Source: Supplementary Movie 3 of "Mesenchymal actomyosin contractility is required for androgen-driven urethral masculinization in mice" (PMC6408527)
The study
The authors ask what actomyosin contractility does while the male urethra forms under androgen. They culture 150 µm slices of embryonic external genitalia at an air-liquid interface and test androgen (DHT) and blebbistatin, an inhibitor of nonmuscle myosin II. Each slice contains the midline urethral plate epithelium and, beside it, the bilateral mesenchyme.

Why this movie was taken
It is the blebbistatin-treated counterpart of a control movie. An E15.5 male slice was filmed live on a CV1000 confocal scanner system. By the methods, treated slices received 100 µM blebbistatin with 10⁻⁸ M DHT; the movie's own doses are not given. Single panel, greyscale, transmitted-light appearance; no fluorescent marker is visible and no structures are labelled. The printed clock runs from 19 h 01 min to 1 day 13 h 17 min, about 15 min per frame; its zero point is not stated. Scale bar 20 µm.

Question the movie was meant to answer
In a slice treated with blebbistatin, do mesenchymal cells move, and in which direction relative to the urethral plate epithelium?

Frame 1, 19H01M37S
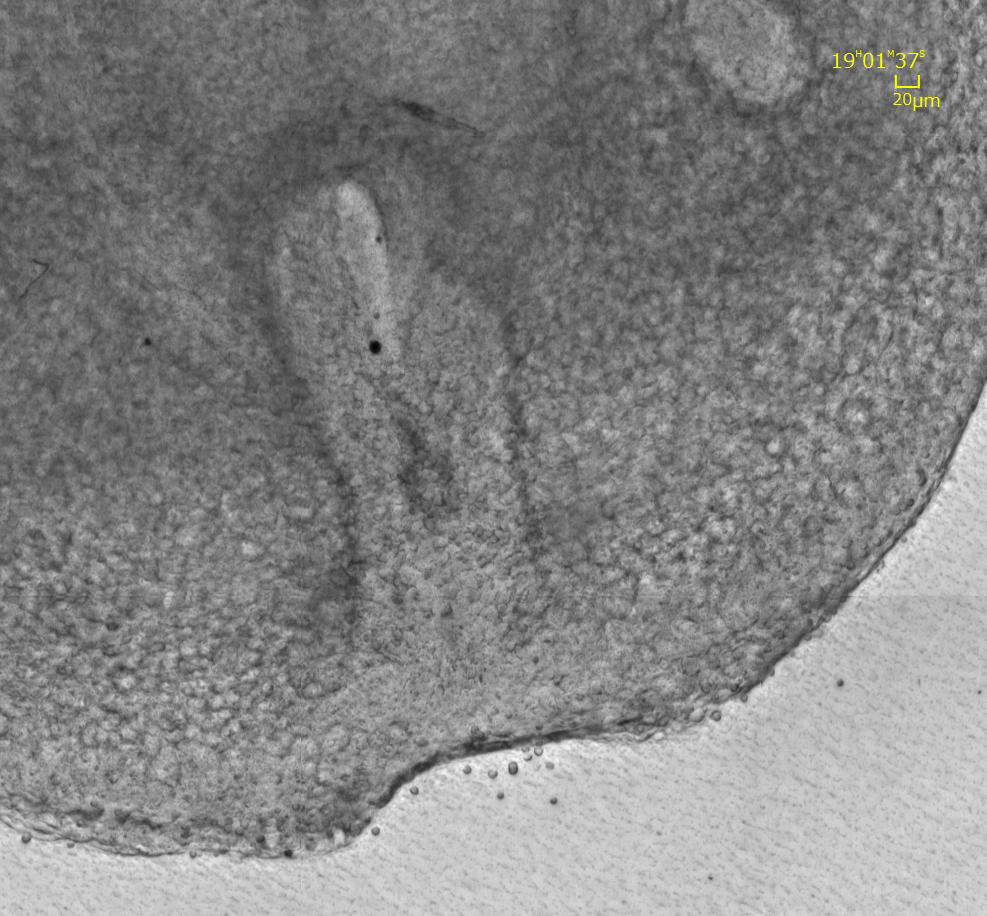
This is the midline of a male mouse genital tubercle, where androgen drives conversion of the urethral plate into an internal tube. The urethral plate epithelium runs from a pale slit, probably the urethral lumen, toward the outer surface, probably ventral, and two dark lines mark what look like its borders with the bilateral mesenchyme. In normal males, androgen acts largely through the mesenchyme: its cells remodel and move toward the midline on the ventral side, helping separate the plate from the surface epithelium so that the urethra becomes internal. Nonmuscle myosin II pulling on actin could supply force for that movement. Blebbistatin holds myosin in a state that binds actin weakly, so the film asks whether mesenchymal cells still travel, and whether they go toward the plate, when contractility is reduced.

At 19 h, the urethra is not visibly internalised: the plate's borders fade near the surface, and no clear mesenchymal bridge separates it from the indented outer epithelium. The mesenchyme remains a dense, granular cell population on both sides, and the slice margin is largely continuous, with a few rounded bodies outside it, probably shed cells. The tissue thus appears structurally intact, but one frame cannot reveal movement, and transmitted light does not report myosin activity.

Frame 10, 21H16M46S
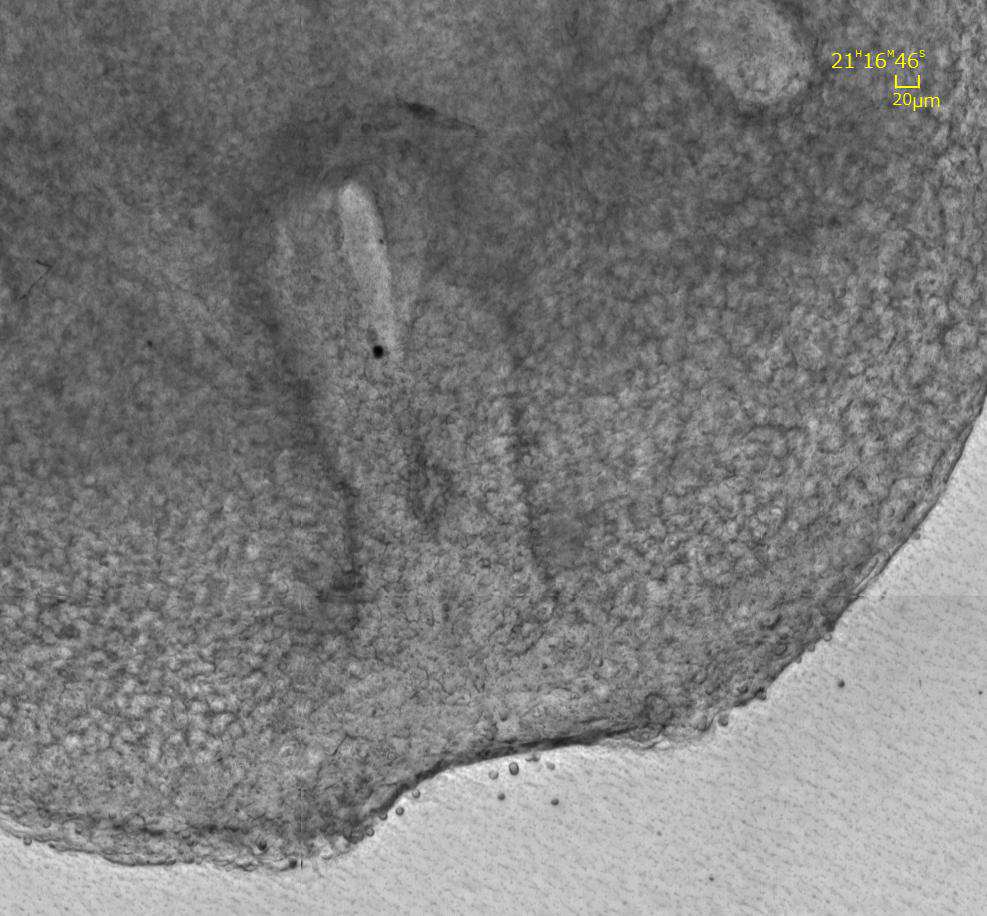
The mesenchyme stays locally active but makes no visible collective advance toward the midline over these two and a quarter hours. Its granular texture rearranges on both sides, yet the two flanks come no closer together, the plate borders hold nearly the same position and spacing, and no mesenchymal bridge forms between plate and surface. This fits weakened myosin II traction, with cells jostling rather than travelling together, though normally slow single-cell movement remains possible.

The clearest tissue movement is the wrong way for closure: the ventral margin, including the indentation, spreads outward by about 7–11 µm. Lower cortical tension may be letting the slice relax and flatten, though ordinary culture spreading could look the same.

Within the plate, the dark central streak beyond the lumen fades and loses about 35 µm from its dorsal end, perhaps as the epithelium shifts along its apical seam, though a focus change could do the same.

The outer epithelium's edge beside the midline indentation grows bumpier, with rounded bodies along it and a ring-like profile about 20 µm across just inside. These are probably cells rounding up or being shed, from lowered cortical tension or simply culture wear.

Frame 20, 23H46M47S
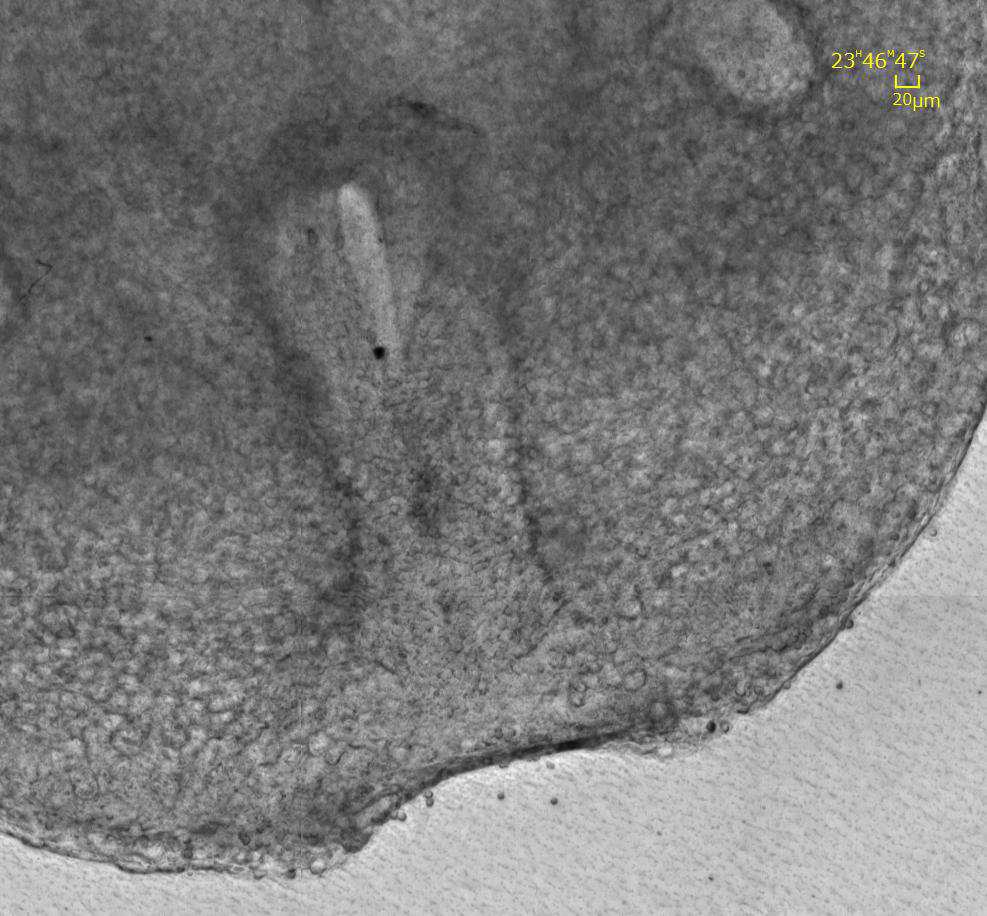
The bilateral mesenchyme still makes no collective move toward the plate, now four and three-quarter hours into the film. Its grain keeps rearranging, but the two flanks stay the same distance apart, the plate borders hold their spacing near the surface, and no mesenchyme has clearly entered the gap between plate and surface. Cells are evidently active without directed displacement, as expected if myosin II cannot supply pulling force. The ventral margin instead keeps spreading outward, by roughly another 5–10 µm along most of its length.

The lumen narrows slightly at most. The central streak recedes by a further 20 µm at its dorsal end, while its two dark limbs merge into one patch. The plate tissue around it moves only a few micrometres, so the streak is not simply carried along; the seam between facing epithelial surfaces may be closing or leaving the plane of view.

Just inside the outer epithelium beside the indentation, several ring-like profiles about 15–20 µm across emerge in the second half of the interval and remain. These are probably rounded or swollen cells: mitotic cells struggling to divide without myosin II are possible, but so are dying cells. A body on the margin also darkens, perhaps a cell being lost.

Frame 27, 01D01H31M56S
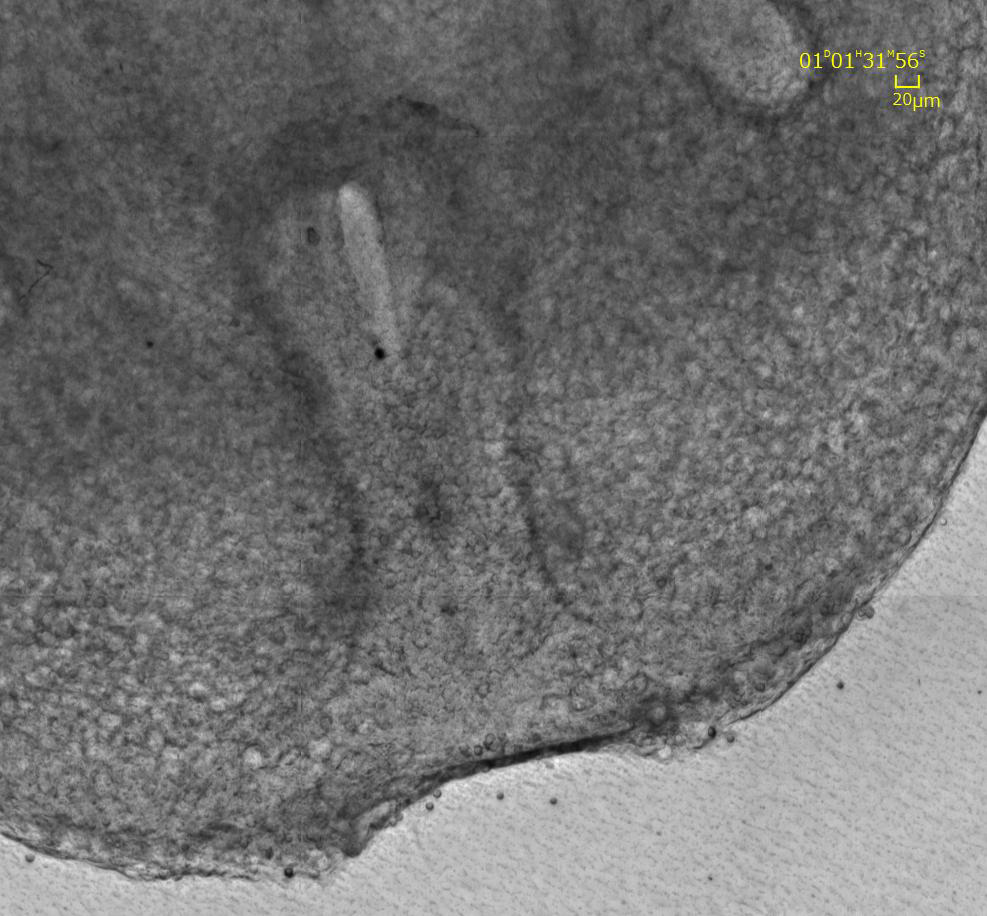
The mesenchyme still does not close in on the plate after six and a half hours of filming. Its cells keep shifting locally, but the two flanks have approached each other by less than a micrometre, the lumen keeps its shape, and no mesenchymal bridge separates plate from surface. The plate borders are at most a few micrometres closer together than before. That persistence strengthens the case for motility without net midline displacement, as expected if myosin II cannot build traction. One plate border can be followed slightly farther toward the surface, which may be local tissue settling or better focus rather than directed migration.

The outer epithelium continues to change, and the ventral margin is still creeping outward. Its tissue darkens beside the indentation, and small rounded bodies line up along the indented layer, probably cells extruded or dying, or debris lying on the slice. The ring-like profiles nearby remain recognisable through much of this interval without visibly dividing, which makes ordinary mitotic rounding less likely and swollen, damaged or division-stalled cells more plausible.

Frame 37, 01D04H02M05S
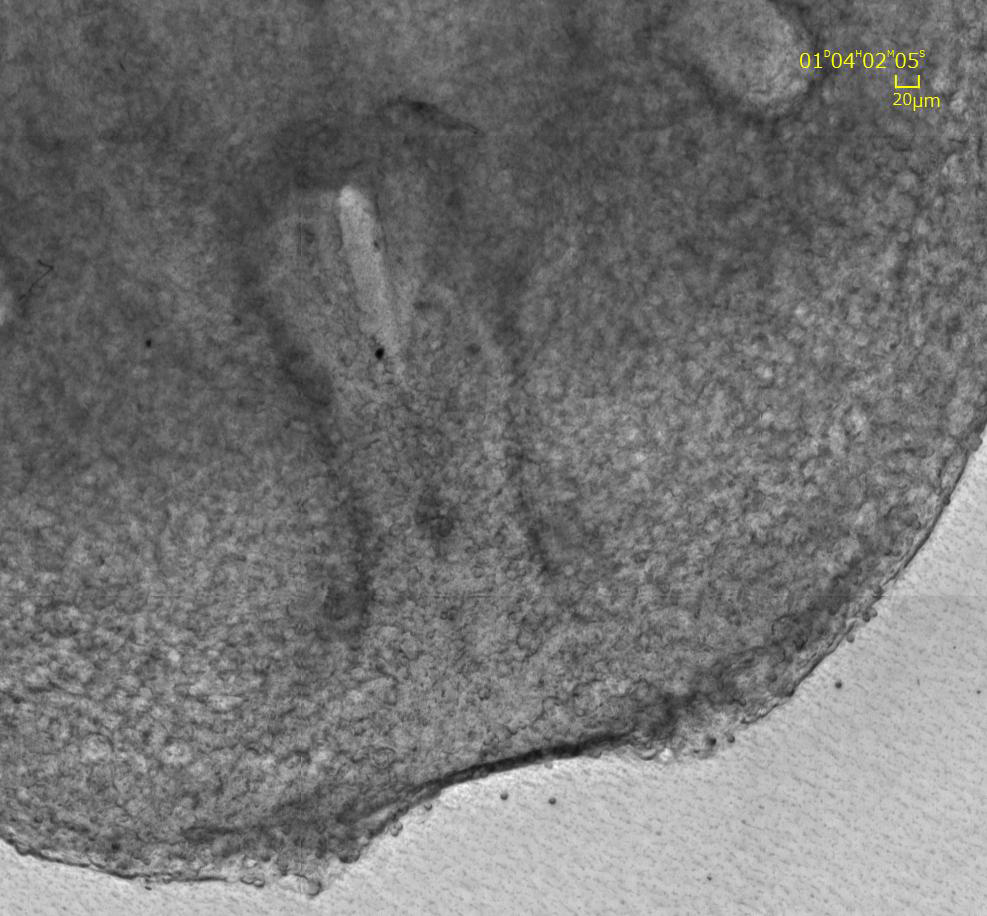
The mesenchyme shows almost no net advance on the plate, now nine hours into the film: its two flanks have come only about 1 µm closer together, and no mesenchymal bridge forms beneath the surface. The plate is nevertheless starting to change shape. One of its borders is edging inward, so the plate is about 5–15 µm narrower than at the start along most of its length, while the other border stays put and the lumen remains open. A one-sided shift of this kind could be the plate narrowing or the tissue settling, and is not the bilateral convergence being tested. Weak mesenchymal displacement fits myosin II-deprived cells that can shift locally but cannot pull together, although general decline of the slice could also stall them. The border stretch that seemed to extend toward the surface has faded again, so it was more likely focus than tissue settling.

The outer epithelium keeps remodelling on both flanks of the indentation as the margin spreads. Its dark band gradually broadens, the ring-like profile within it becomes obscured, and the margin gathers more rounded bodies, especially at the lip where tissue bulges outward by roughly a cell diameter. The layer is probably thickening or curling as cells round up and loosen, from lost cortical tension or culture damage.

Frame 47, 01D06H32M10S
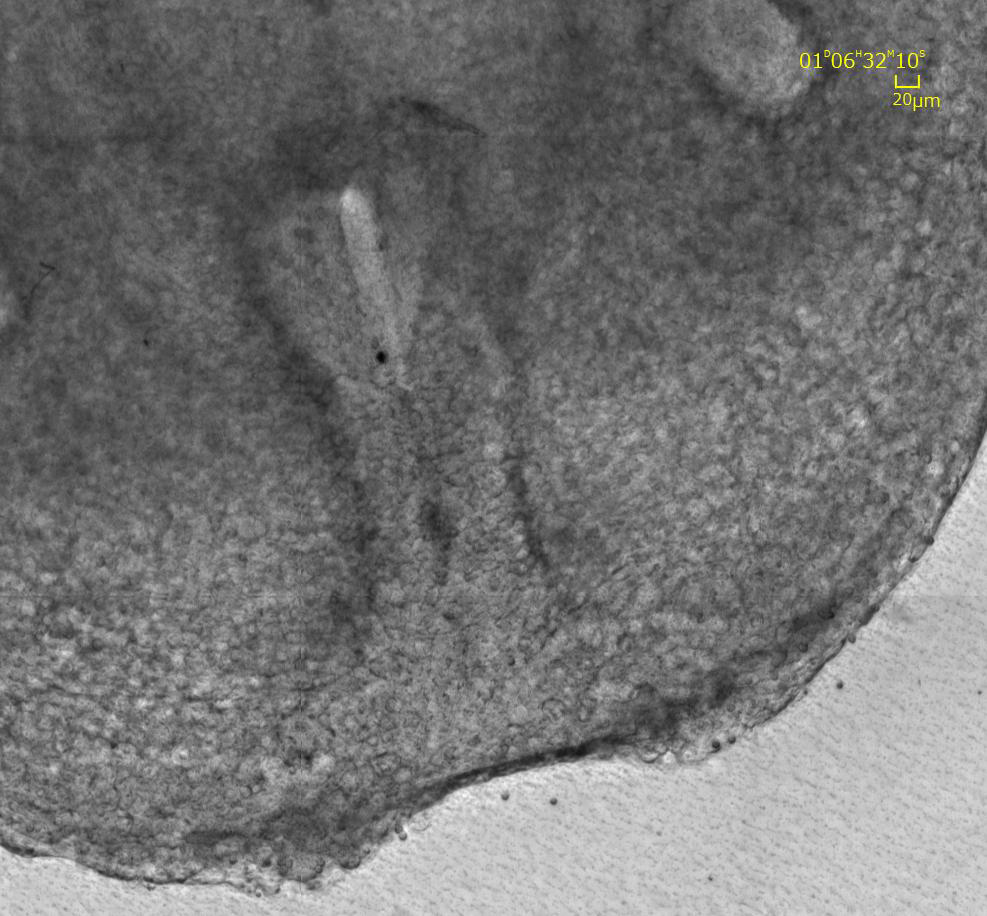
The mesenchyme still barely approaches the plate after eleven and a half hours: its two flanks are only about 2 µm closer together than at the start, and no bridge forms beneath the surface. One plate border keeps moving inward, so much of the plate is now some 10–20 µm narrower. Because the mesenchyme beside it moves much less, plate narrowing explains this better than cells marching in. Near the surface end of the other border, the texture now shows fine oblique streaks, visible for over an hour. These may be cells elongating or aligning side by side, which actin-driven protrusion could allow even with weak myosin II, but the streaks do not amount to migration.

Within the plate, the central streak becomes more compact and extends slightly toward the surface, while the lumen looks marginally narrower. The apical faces could be settling together, although focus may also alter the streak.

The outer epithelium keeps loosening: a paler rim lies outside its dark band, and the bulging lip flattens as its outermost body disappears, probably shed. Two ring-like profiles stand just inside; one fades, but the other stays clear for about two hours without visible division. A swollen or division-stalled cell therefore remains likelier than a completed mitosis.

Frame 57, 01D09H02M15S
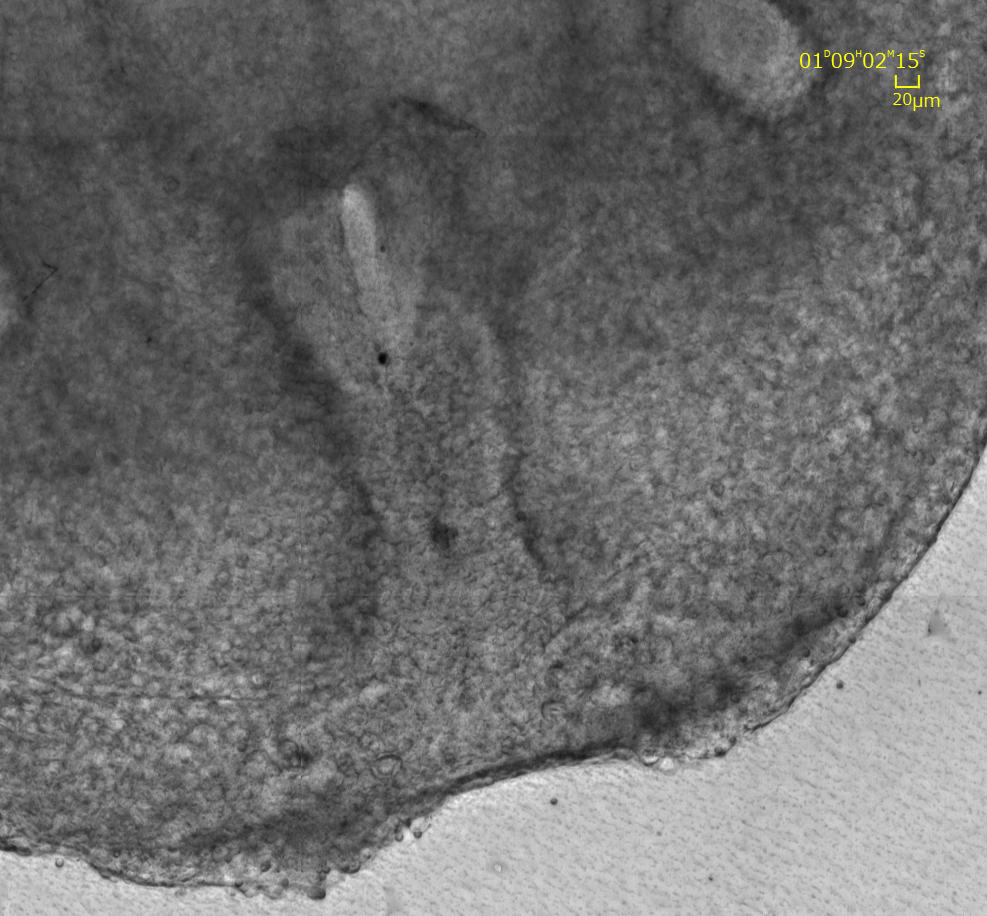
The mesenchyme makes little net advance on the plate after fourteen hours: its two flanks have come about 4 µm closer, and no bridge crosses beneath the surface. What creep there is comes from one side, while the other side moves mainly toward the surface. The plate keeps narrowing, mostly on that first side, by roughly another 5–10 µm over this interval. Local cell activity thus continues without the coordinated, two-sided displacement expected if myosin II traction were effective.

The oblique streaks at the end of one plate border have sharpened into a nearly continuous line that curves away from the midline, and a fainter, broken line has appeared on the opposite flank. I earlier read the streaks as cells elongating, but the line may instead be the basal boundary where plate epithelium flares into surface epithelium. If so, the plate remains joined to the surface and its separation has not begun here.

Within the plate, the central streak loses its surface-ward tail and stays a compact spot, so it shows no lasting seam extension. One ring-like profile inside the outer epithelium persists through the whole two and a half hours without visible division, fitting a swollen or stalled cell better than normal mitosis, while rounded bodies remain along the margin.

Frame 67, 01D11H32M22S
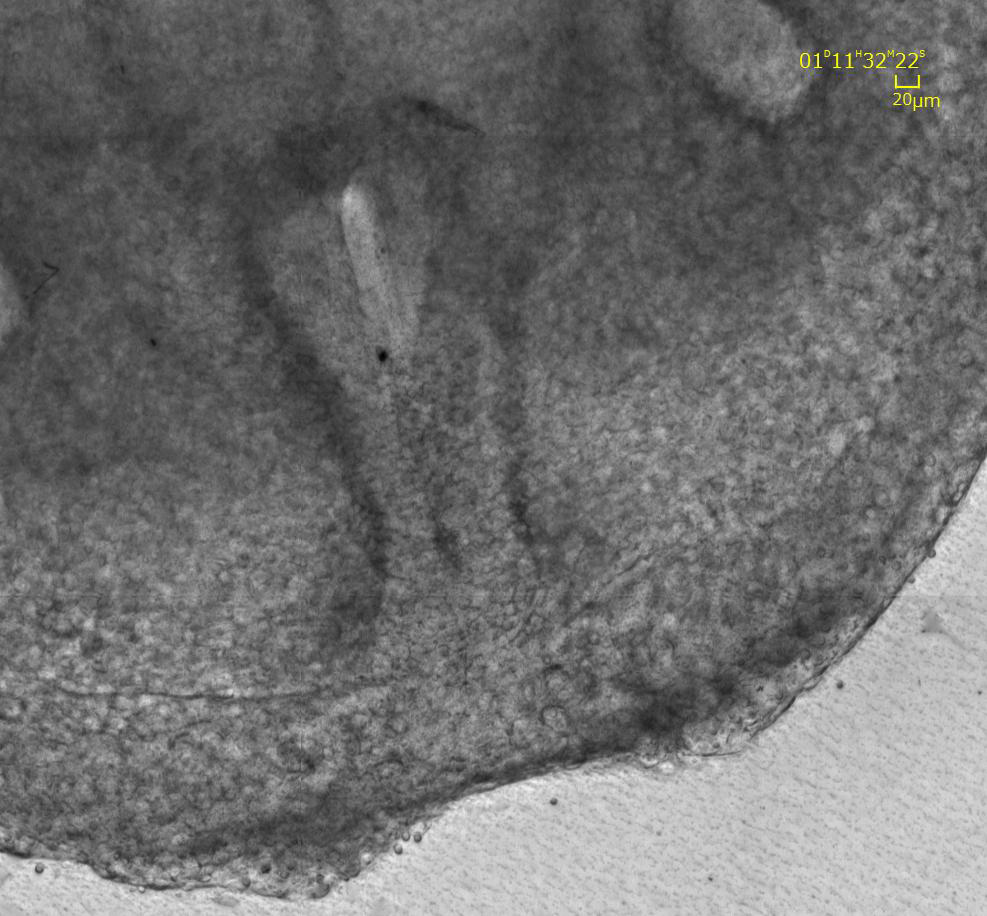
The mesenchyme still makes no two-sided advance on the plate after sixteen and a half hours, and no bridge separates it from the surface. On one flank it has crept inward by roughly 10 µm relative to the plate; on the other it shows no net approach. Near the surface the plate borders come another 5–10 µm closer together. One border has faded while the other sharpened, so focus blurs the measurement, but the narrowing has run in one direction for hours, which favours a real, slow change in plate shape over a passing focus shift.

On the flank opposite the oblique line, the faint line gradually becomes continuous and reaches toward the plate. The paired lines may mark matching tissue boundaries or folds. Both lie well over 100 µm inside the margin, deep for a simple surface epithelium, so my earlier reading of a plate flaring into that layer is less secure.

The central streak lengthens again after its compact phase, so its shape remains poor evidence for seam movement. One ring-like profile persists near the surface without visible division, still fitting a swollen or stalled cell, while the outer margin continues to carry rounded bodies.

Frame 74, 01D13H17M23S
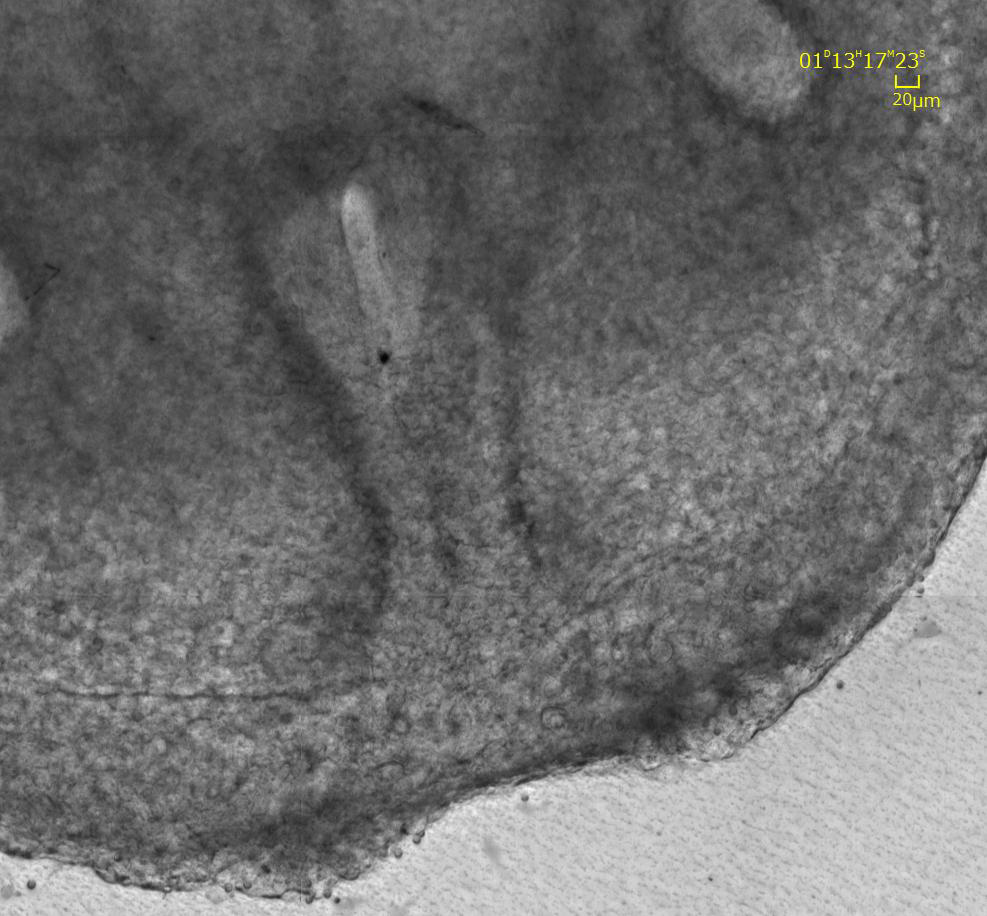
The mesenchyme ends the film, after just over eighteen hours, without a two-sided move toward the plate. Its two flanks have come only about 9 µm closer together in all, nearly all of it creep on one side, and no mesenchymal bridge forms beneath the surface. The plate's width is almost unchanged over these last hours, so its slow narrowing, by roughly 20–35 µm near the surface end, has levelled off; the lumen stays open. Weak, one-sided movement is what would be expected if myosin II normally supplies the traction for midline displacement. Attributing it to blebbistatin still needs evidence that the slice stayed healthy, and slow single-cell migration cannot be excluded.

The paired lines flanking the plate lose definition: the oblique one blurs, and the opposite one no longer reaches as near the plate. Its earlier approach was therefore probably a fold or boundary passing through focus, not tissue growing inward.

One ring-like profile near the outer epithelium holds its place throughout without visible division, again favouring a swollen or stalled cell, while rounded bodies remain along the margin.

